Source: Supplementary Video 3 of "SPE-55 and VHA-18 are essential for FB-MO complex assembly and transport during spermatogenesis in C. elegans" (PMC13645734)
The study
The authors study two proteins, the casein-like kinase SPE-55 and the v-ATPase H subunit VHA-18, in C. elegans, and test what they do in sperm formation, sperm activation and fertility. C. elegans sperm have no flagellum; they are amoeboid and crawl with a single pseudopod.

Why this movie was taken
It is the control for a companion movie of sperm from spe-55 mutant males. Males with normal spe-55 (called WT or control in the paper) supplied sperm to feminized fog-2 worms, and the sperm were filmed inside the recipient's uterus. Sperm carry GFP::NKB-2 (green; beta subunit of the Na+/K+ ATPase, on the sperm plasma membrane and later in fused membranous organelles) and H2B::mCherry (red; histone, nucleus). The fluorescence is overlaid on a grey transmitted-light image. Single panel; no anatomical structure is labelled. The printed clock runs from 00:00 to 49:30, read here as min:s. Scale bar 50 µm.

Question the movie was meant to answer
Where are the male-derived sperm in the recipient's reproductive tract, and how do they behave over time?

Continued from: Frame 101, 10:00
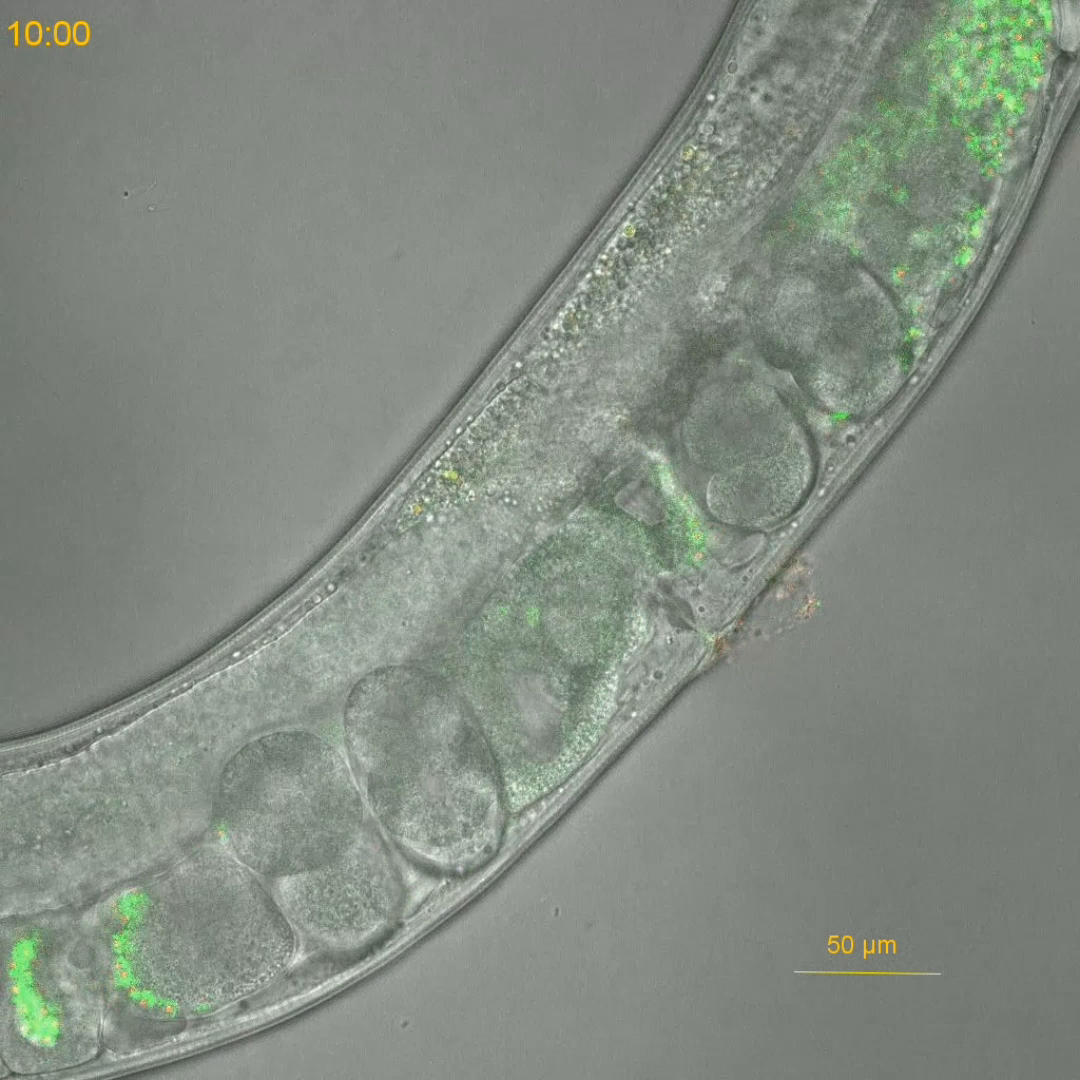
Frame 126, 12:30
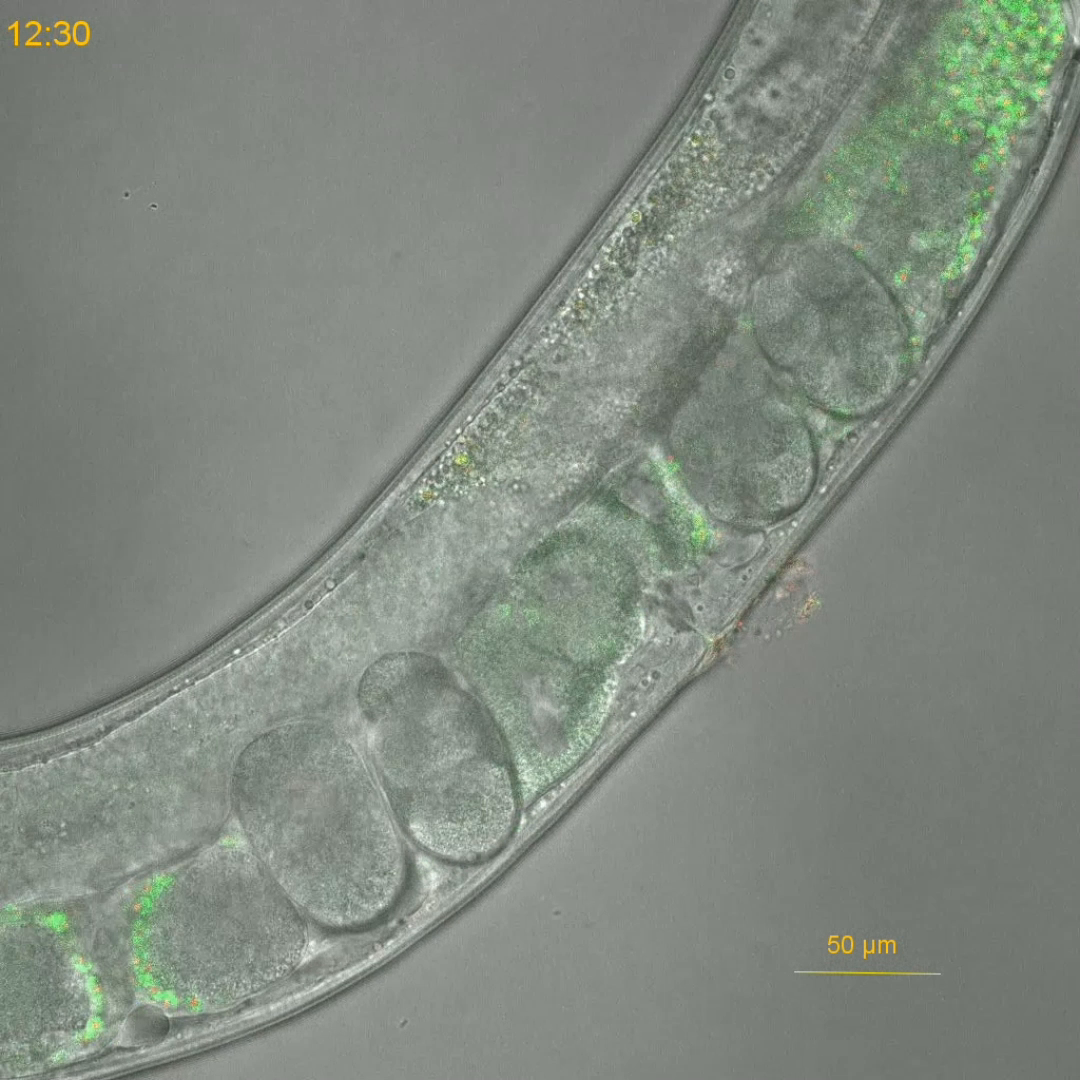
Ovulation is probably under way in the lower arm, bringing a new oocyte into the sperm store. The compact sperm mass in the spermatheca shrinks from 11:30 and disperses between 12:00 and 12:30. A broad granular cell then occupies its place, with GFP::NKB-2 and H2B::mCherry sperm pushed into a layer around the cell's vulva-facing edge. The neighbouring eggs also shift several micrometres toward the vulva. Known ovulation, driven by sheath contraction and opening of the distal spermatheca, would do this and press the oocyte against sperm; a focal change contributes, and fertilization itself is not visible.

The younger embryo has lost its boundary by 10:30. Its outline stays smooth, and a round, nucleus-like clearing appears near its middle at 11:00. Regressed pseudocleavage fits best, because that furrow is known to relax as the two pronuclei meet (PMC2323969). A division now out of the plane is not excluded. The few sperm that followed this embryo's inner edge stop in the crevice before the lowest egg from about 10:30.

The older embryo now shows at least three lobes, so it has probably passed the two-cell stage. The crescent, vulval band and upper-arm sperm hold their stations.

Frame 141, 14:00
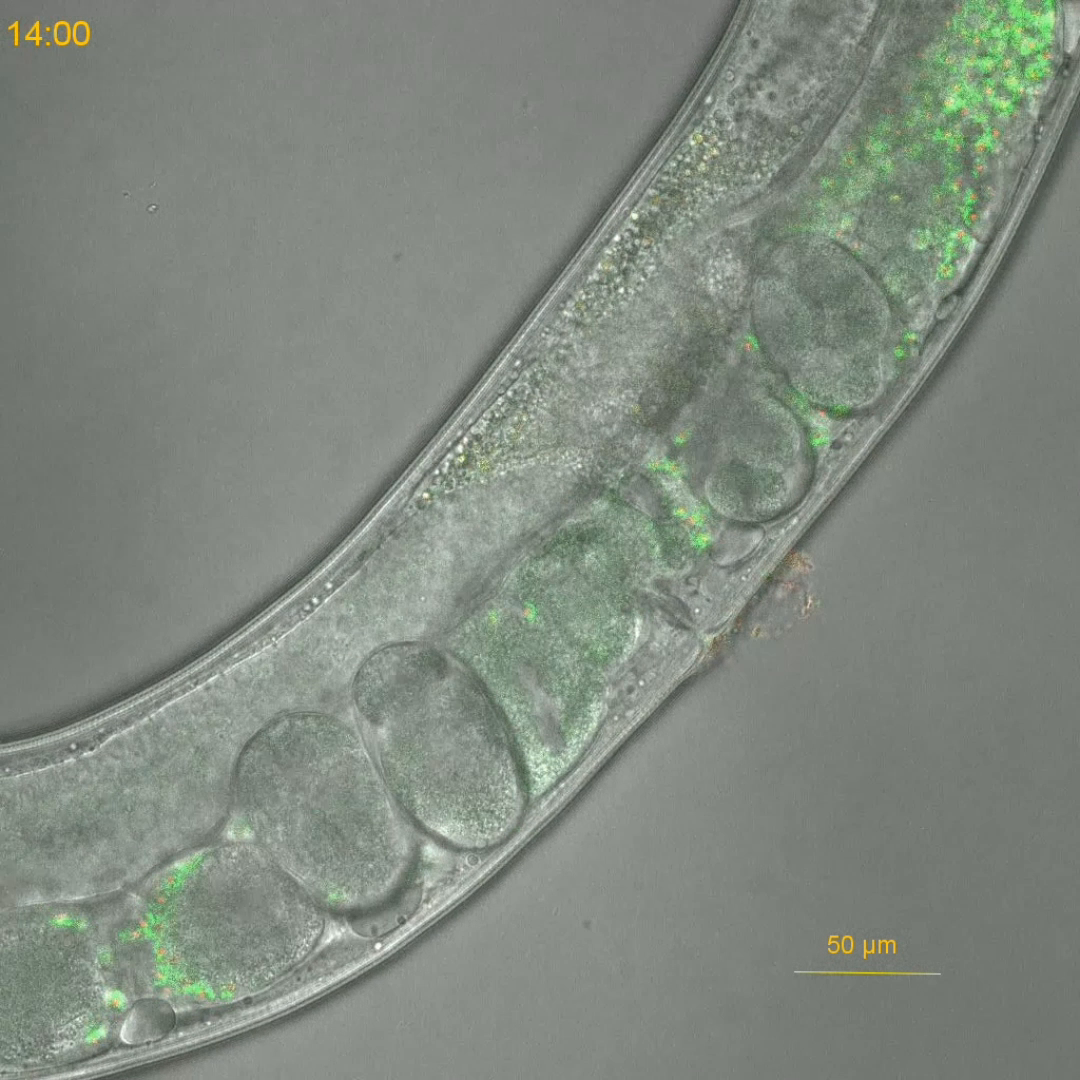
The newly arrived cell still occupies the lower spermatheca, and the eggs ahead of it are giving way. The lowest egg moves roughly 7–9 µm toward the vulva, mostly between 12:30 and 13:30. Its neighbours shift less, so the row packs together. Pressure from the filled spermatheca or uterine muscle contraction probably drives this, and the cell has not visibly exited.

The sperm crescent travels with the lowest egg, suggesting adhesion or trapping against its surface. Meanwhile, the layer around the spermathecal cell breaks into scattered clusters, and sperm now bridge the passage between the two populations. They could be crawling back toward the spermatheca or being displaced from it; no track establishes direction, and focus contributes.

The younger embryo remains undivided. The older embryo's internal boundary fades, leaving one notch, so my 12:30 inference that it had passed two cells is less secure. Around the upper-arm eggs, sperm resolve into discrete GFP::NKB-2 clusters with H2B::mCherry nuclei, but because sharpness changes across that arm, this is not evidence of new arrivals.

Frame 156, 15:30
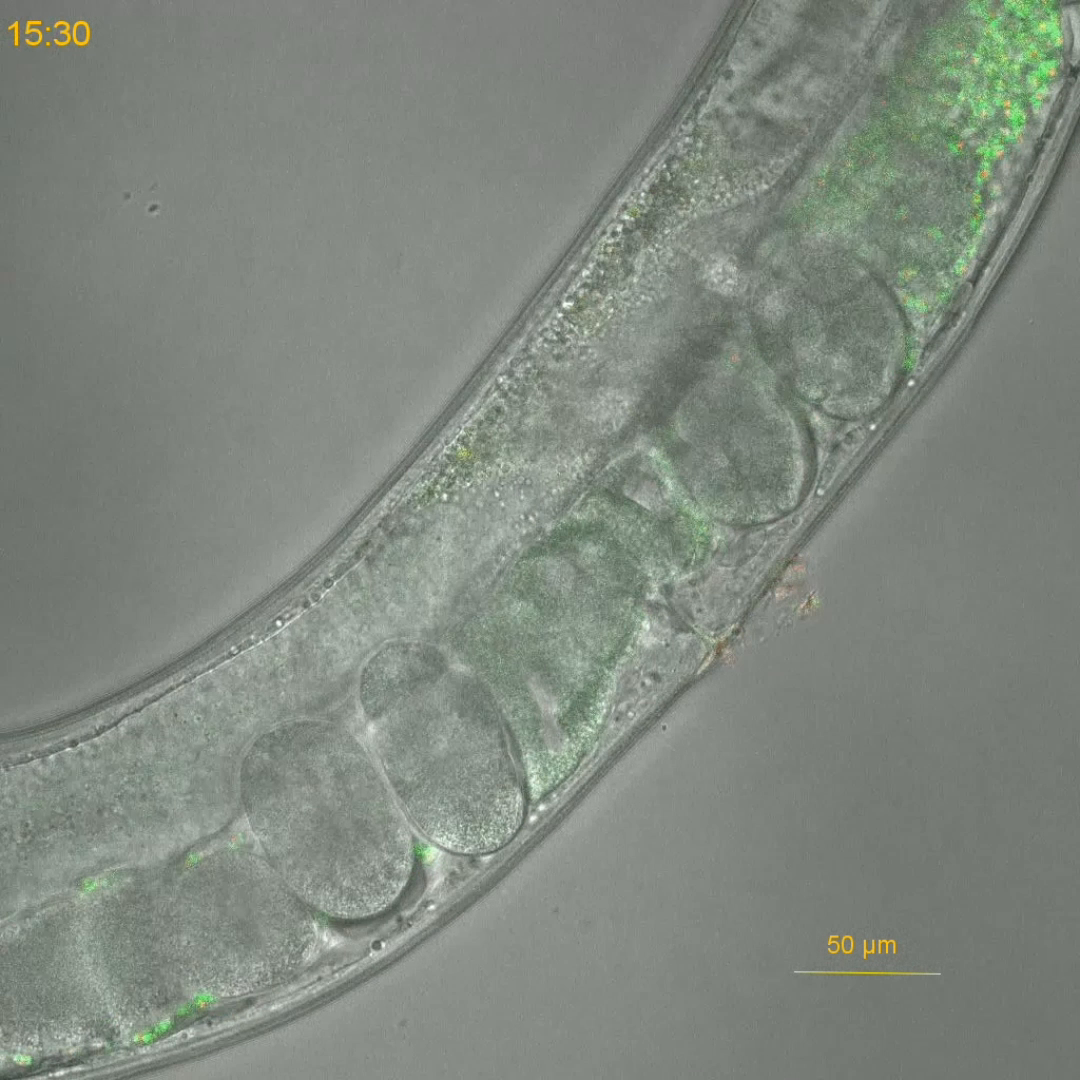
The newest egg is probably starting to leave the spermatheca and push into the uterus, displacing sperm from in front of it. The passage between it and the egg ahead closes by 15:00, and their facing surfaces flatten. The tissue and sperm that filled this passage at 14:00 have given way, as opening of the spermatheca-uterine valve would allow. The crescent on the lowest egg breaks up, leaving sperm mainly in strips along both uterine walls, plus a faint GFP::NKB-2 band at the interface, probably sperm out of focus. This weakens my 14:00 suggestion that sperm adhere to that egg; loose trapping fits better. The newest egg's rear is still outside the field, so exit is not complete. A focal change and spreading of the soft lowest egg also alter the interface.

A compact sperm group with H2B::mCherry signal stays in the wall-side gap between the two embryos from 14:30, consistent with lodging there. The younger embryo remains undivided. Sperm near the vulva and between upper-arm eggs fade along with a focal shift, while the dense upper-arm population persists.

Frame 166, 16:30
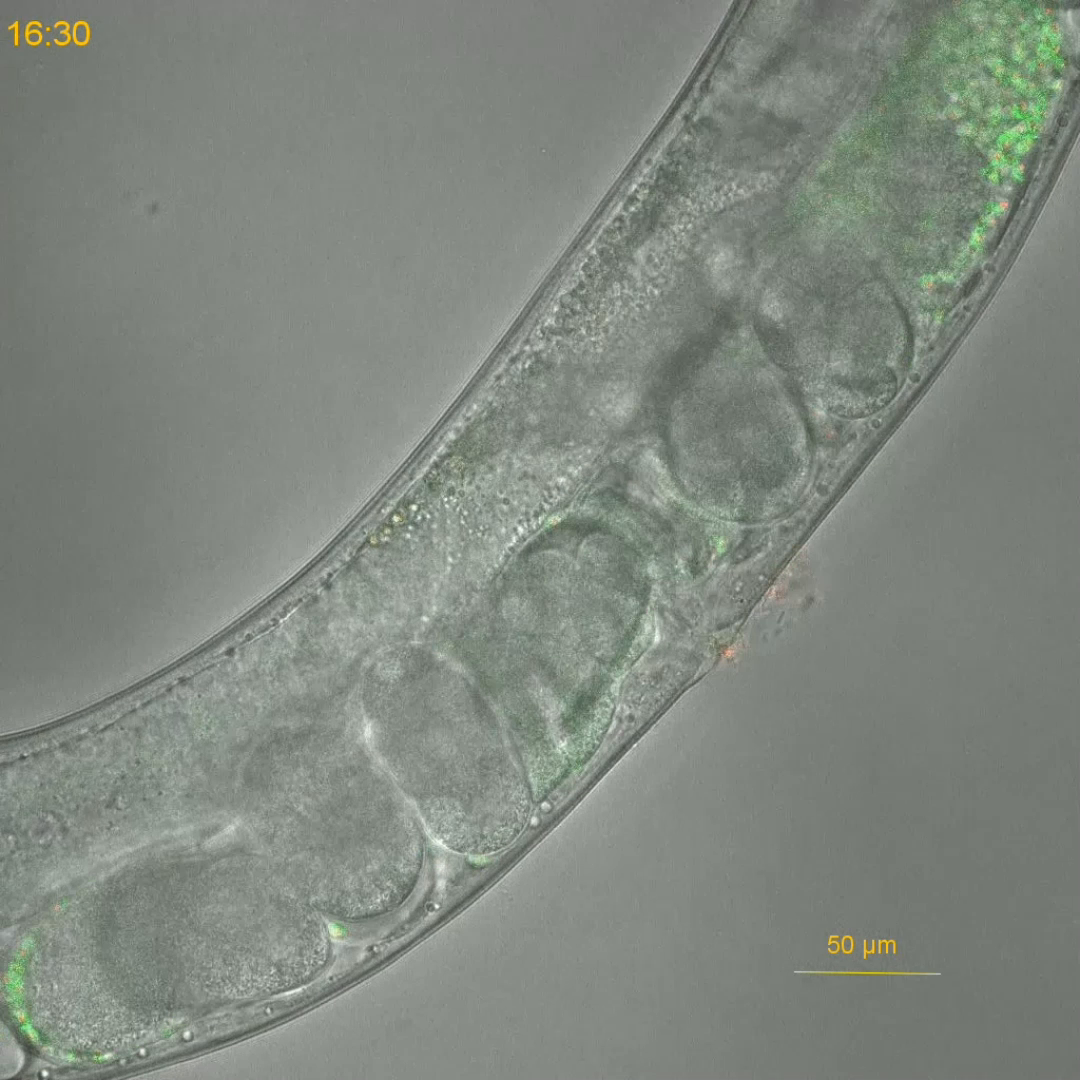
The newest egg has probably completed its passage from the spermatheca into the uterus. By 16:30 its rear end is in view, rounded and granular, with a crescent of GFP::NKB-2 sperm wrapped behind it and a closed tissue boundary behind the sperm. That is about four minutes after it filled the spermatheca. In a published wild-type example the valve opened about 6 min into the recording and exit took until about 10 min (PMC3650001), so this is a fairly quick transit. With the egg ahead it now forms a profile of about 100 µm, the length of two eggs end to end with a blurred, overlapping interface.

Sperm that lay along both uterine walls at 15:30 are mostly gone from there. They were probably left behind as the egg slid past, and now sit at its rear; no individual is tracked, and a strong focal shift contributes.

The wall-side sperm group between the two embryos is replaced by a small spot about 20 µm nearer the vulva. It could be the same sperm moving or others coming into focus.

The younger embryo stays undivided. The uppermost clear egg shows several internal boundaries by 16:00, so it is probably multicellular. Upper-arm sperm remain densely packed, still holding their store.

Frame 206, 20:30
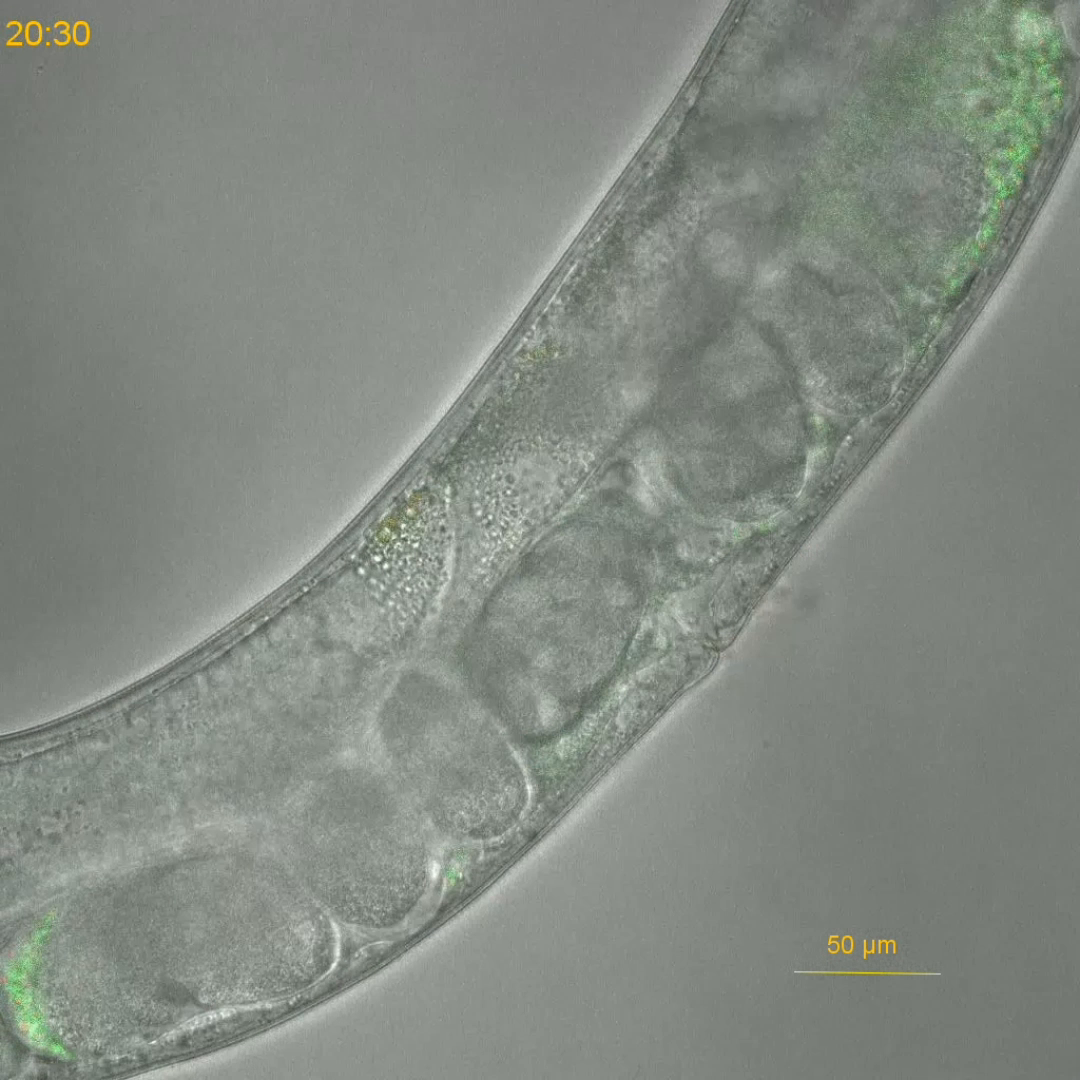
Sperm are gathering behind the newest egg, in the pocket between its rear and the closed end of the uterus. The thin GFP::NKB-2 layer there thickens from about 17:00, covers about a third more area by 19:30, and forms a compact wedge by 20:30 as the egg's end flattens and sits a few micrometres nearer the vulva. Sperm swept out with an egg are known to crawl back into the constricting spermatheca (PMC7340503), and gathering at this end would be the first step. I see no individual tracks, and the spermathecal lumen itself is out of view, so return is not shown. The egg and the one ahead still form one profile of about 100 µm, two eggs with an unclear interface.

In the upper arm, the wall strand of sperm reaches alongside the uppermost egg by 19:30, and GFP::NKB-2 appears in the next gap at 20:30. A nearly stationary H2B::mCherry nucleus was already there, so resident sperm coming into focus are as likely as new arrivals. The store itself persists.

The younger embryo remains undivided. The upper-arm egg nearer the vulva now looks lobed, so it is probably multicellular, though the plane shifts sharply after 19:30.

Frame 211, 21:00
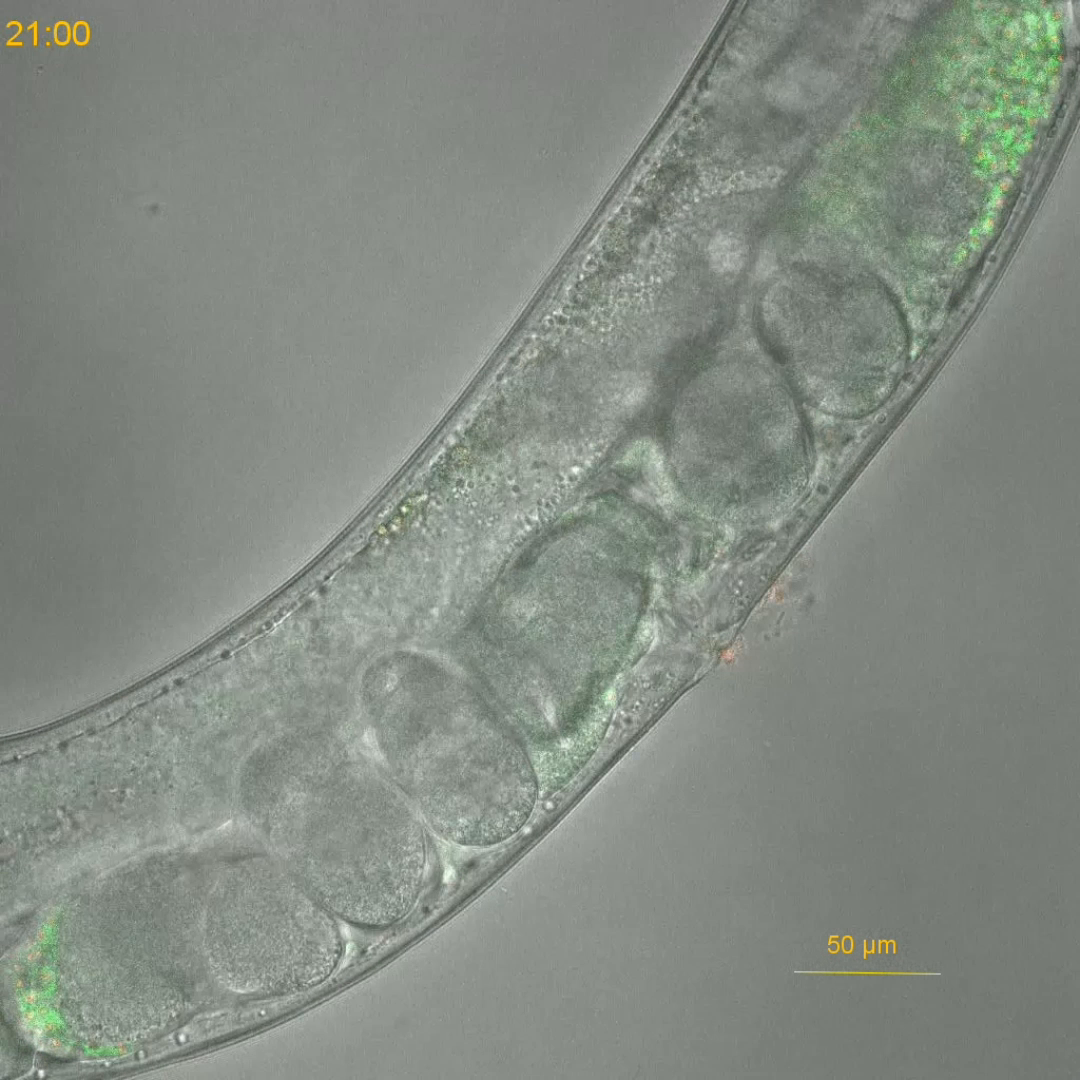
The newest egg in the lower arm is now clearly separate from the egg ahead. What read as one profile of about 100 µm resolves into a rounded egg, roughly 45 µm long, overlapping the edge of a larger granular cell. This confirms the overlap suspected at 16:30. The plane changed abruptly, so the new outline shows no division.

Sperm still cap the newest egg's rear, and their H2B::mCherry nuclei now show among the GFP::NKB-2. A few line the wall about 15 µm farther toward the vulva; they may be crawling or newly in focus.

The upper-arm store persists, while its strand beside the uppermost egg and the sperm in the next gap fade, which favours resident sperm passing out of focus over new arrivals. The younger embryo remains undivided.

Red-channel specks without GFP::NKB-2 sharpen outside the vulva. They have been there since 00:00, so they are remnants of earlier expelled sperm or autofluorescent debris, not a new expulsion.

